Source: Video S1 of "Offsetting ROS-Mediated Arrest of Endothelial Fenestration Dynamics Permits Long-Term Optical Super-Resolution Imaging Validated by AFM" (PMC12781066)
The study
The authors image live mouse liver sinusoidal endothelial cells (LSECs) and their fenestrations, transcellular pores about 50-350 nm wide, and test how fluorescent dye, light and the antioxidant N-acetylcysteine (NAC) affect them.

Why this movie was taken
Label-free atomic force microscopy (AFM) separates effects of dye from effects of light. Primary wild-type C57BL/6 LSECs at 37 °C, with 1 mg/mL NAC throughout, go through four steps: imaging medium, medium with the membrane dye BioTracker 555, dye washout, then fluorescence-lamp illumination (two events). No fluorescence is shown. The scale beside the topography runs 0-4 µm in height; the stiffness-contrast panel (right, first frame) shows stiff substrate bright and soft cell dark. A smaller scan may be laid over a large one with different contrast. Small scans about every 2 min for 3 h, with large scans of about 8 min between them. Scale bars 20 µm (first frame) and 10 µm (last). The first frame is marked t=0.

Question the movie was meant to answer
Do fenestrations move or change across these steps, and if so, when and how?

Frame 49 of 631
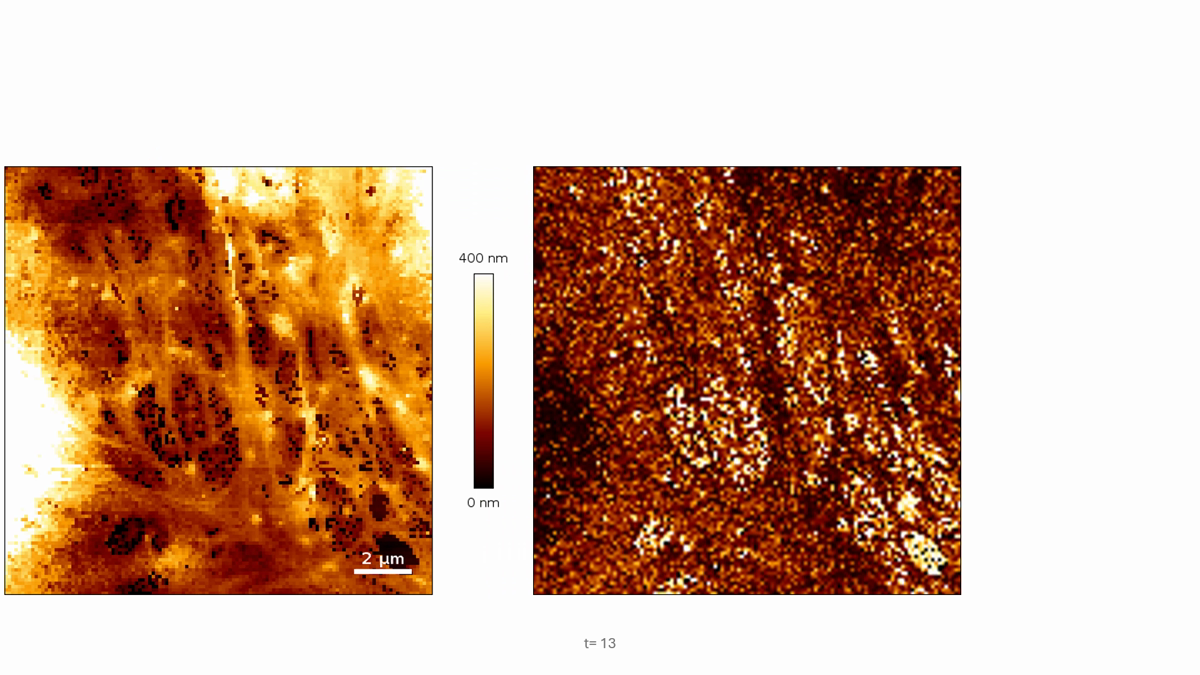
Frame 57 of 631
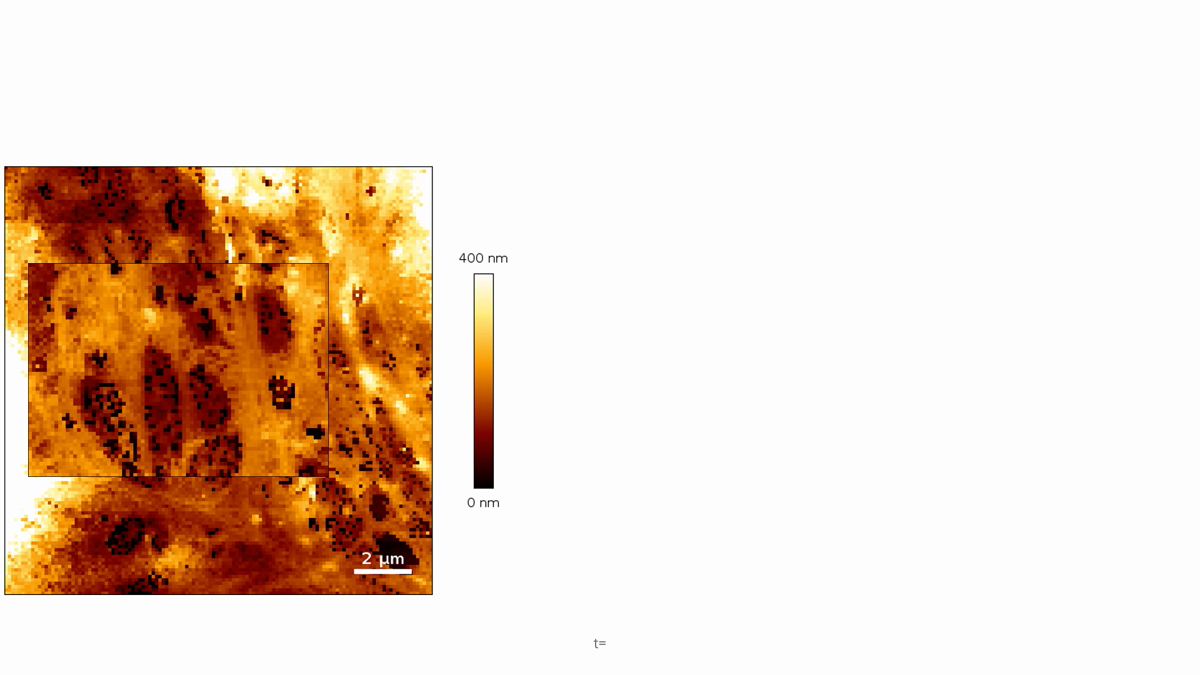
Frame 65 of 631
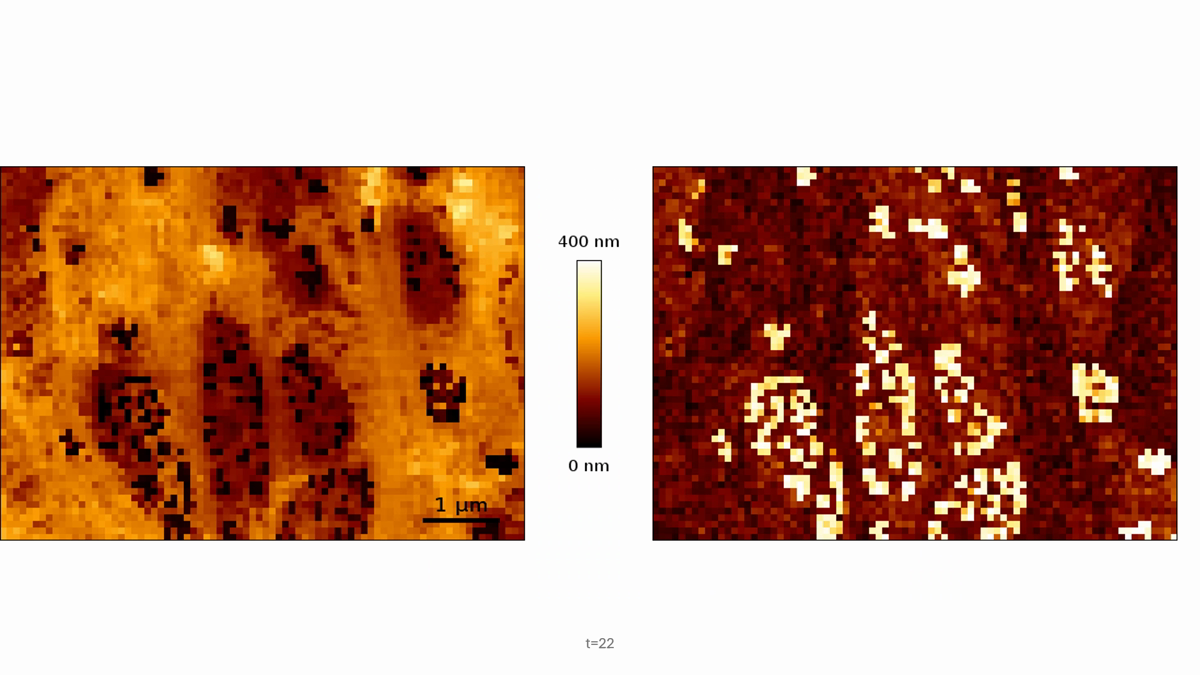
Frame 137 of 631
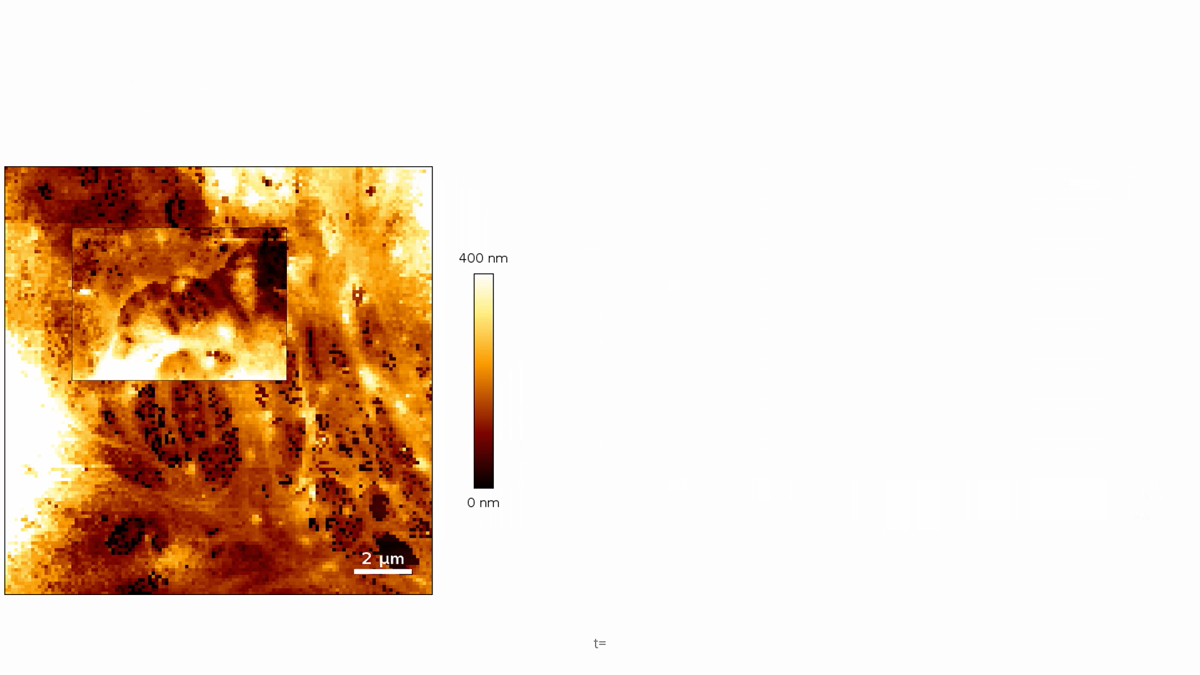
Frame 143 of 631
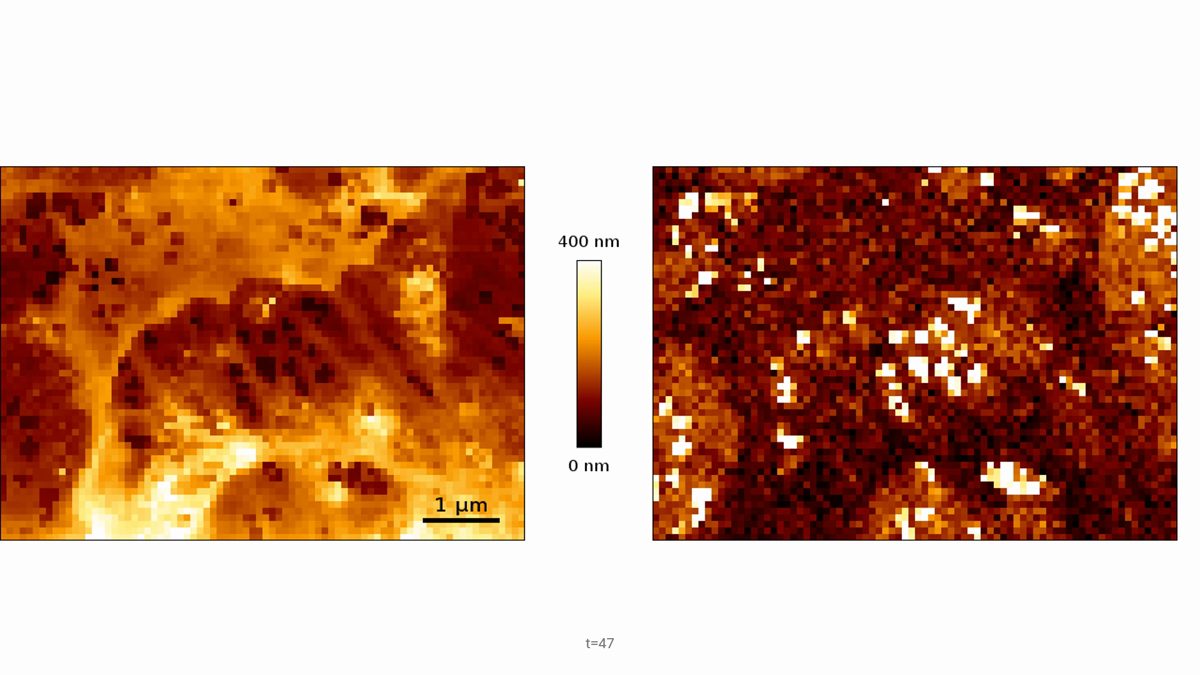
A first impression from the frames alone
Pores crowd into a compact cluster, fuse into one opening about 0.5 µm wide, then separate into small pores again. Seen: the plate's stiff points pack into a dense patch at t=34. A single deep, stiff opening holds that place at t=37, and separate small pits and stiff points return at t=38. A similar order recurs beside the thick cytoplasm: compact patches from t=126, two openings of about 0.5 µm at t=138, and a row of small pores at t=139. Inference: crowding may precede loss of the membrane lattice between pores, and the cell may then rebuild that lattice within one or two minutes. The first cycle occurs before dye or light, so fused gaps may be part of normal turnover and not only a sign of damage. A lattice too thin or too mobile for the tip to register could look the same.

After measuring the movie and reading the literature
Liver cell pores merge briefly, then separate again
In one unlit, dye-free liver vessel-lining cell, a tight group of tiny pores was replaced for a single scan by one hole about half a micrometre wide and then by small separate pores, and one larger hole in the authors' second movie, with dye present, also opened and shrank back within about five minutes, while another there did not close.

Liver sinusoidal endothelial cells carry groups of pores, fenestrations, separated by thin strands of cytoplasm. The first reader saw, before dye or light, one group crowd together, become one opening and separate again. Whether strands truly break and are rebuilt needs faster, lower-force scans, which do not exist here.

The core event is in the data, once. I recovered the scan grid, 80 by 57 points about 85 nm apart, and compared 67 small scans. Density of stiff points in the tracked plate rose from 0.28 to about 0.48 by t=32-35. At t=37 one patch was filled in both channels: 24 of 25 stiff points in a 5x5 window (median 18, next 22), and 20 of 25 stiff and deep (median 8, next 18). It is about 0.5 by 0.4 µm. At t=38 nothing filled remained and small pits occupied the place. The neighbouring plate kept single-pore detail in the same scan. Independently missed strands almost never fill such a patch; strands missed together remain possible.

Against it: depth alone is not unique (frame 583 scores 21), long stiff runs occur elsewhere, and stiff points in the plate fell from 71 to 59 as the hole formed, so total opening did not grow. The reader's second cycle, t=126-139, is not established: filled cores reach 9 points and density is ordinary.

Video S2 gives better support. With dye but before light, a gap held 58, 77, 71 and 12 filled points at t=36, 37, 38 and 40, and by t=41 only small pores remained. Four scans in a row make a scanning accident improbable. S2 also limits the reading: the place was not densely crowded just before, closure passed through a smaller single hole, and a second gap grew and did not close. So two reversible gaps were seen and one lasting one. Crowding as a cause and rebuilding of lattice are untested.

The best reading is a short-lived gap, about 60%. The main rival is a soft lattice pressed down or missed by the tip; load was 200-350 pN with a 25 nm tip, and the same field warns of load-dependent merging.

The source paper reports gap closure under NAC by optical imaging and AFM gaps under Oxyrase, but for this AFM run plots only pore speed; Fig 4 omits t=34-37. Supplementary figures were read as captions only. The nearest opened work, PMC7311612, describes gaps in control cells, closing and re-opening pores and defenestration centres. This is a new, faster-sampled case of a known kind; the 2019 tracking paper could not be read.

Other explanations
1. Strands present but pressed down or missed as a unit by the tip (about 25% for S1): load 200-350 pN, tip radius 25 nm; the same field warns of load-dependent enlargement and apparent merging (PMC11556108). Against: adjacent plate resolved; independent misses cannot fill the patch. Correlated misses are untested.
2. Real gap made by repeated tapping and then healed: cannot be separated from the leading reading. Against: 1 of 67 scans.
3. One pore dilates and others move in afterwards (about 15%): published widening up to 200-300%; stiff-point number did not rise. Against: several pits occupy the place at t=35.
4. Video or display artefact: rejected; held frames are identical and both channels show the hole.

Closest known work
Nearest opened: PMC7311612, live-AFM review: gaps above 400 nm, gaps appearing in control cells after 80 min, fenestrae that close, re-open and 'blink', widen up to 300%, and defenestration centres seen live. Left as new: a pore group replaced by one gap and small pores again within 1-5 min, with counts.
PMC12781066 (source, opened): gap closure in NAC cells by optical imaging at 15 min spacing; not reported for these AFM runs.
PMC5554186 (opened in passages): live AFM of opening and closing under drugs; no reversible fusion in passages read.
PMC11556108 (opened in passages): dynamic fenestrations, merging into gaps cited for partial hepatectomy, warning on load-dependent merging.
PMC5490010, PMC10959525 (abstracts only): transcellular tunnels in other endothelium, limited by line tension and membrane stiffness; a possible mechanical parallel.
The 2019 tracking paper cited in the review was not found in the open collection and may already show this.

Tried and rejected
General tip blunting at t=37 (neighbouring plate resolved). Frame duplication or splice. Chance merging of independently missed strands. Threshold choice. The t=126-139 cycle as an equal repeat. Crowding as a required precursor (S2). Reversibility as a general rule: the S2 gap at t=60-74 grew from 52 to as much as 273 filled points and had not closed when the field was left. A corner gap in S2 (t=34-47) that shrinks was left out because the image edge cuts it.

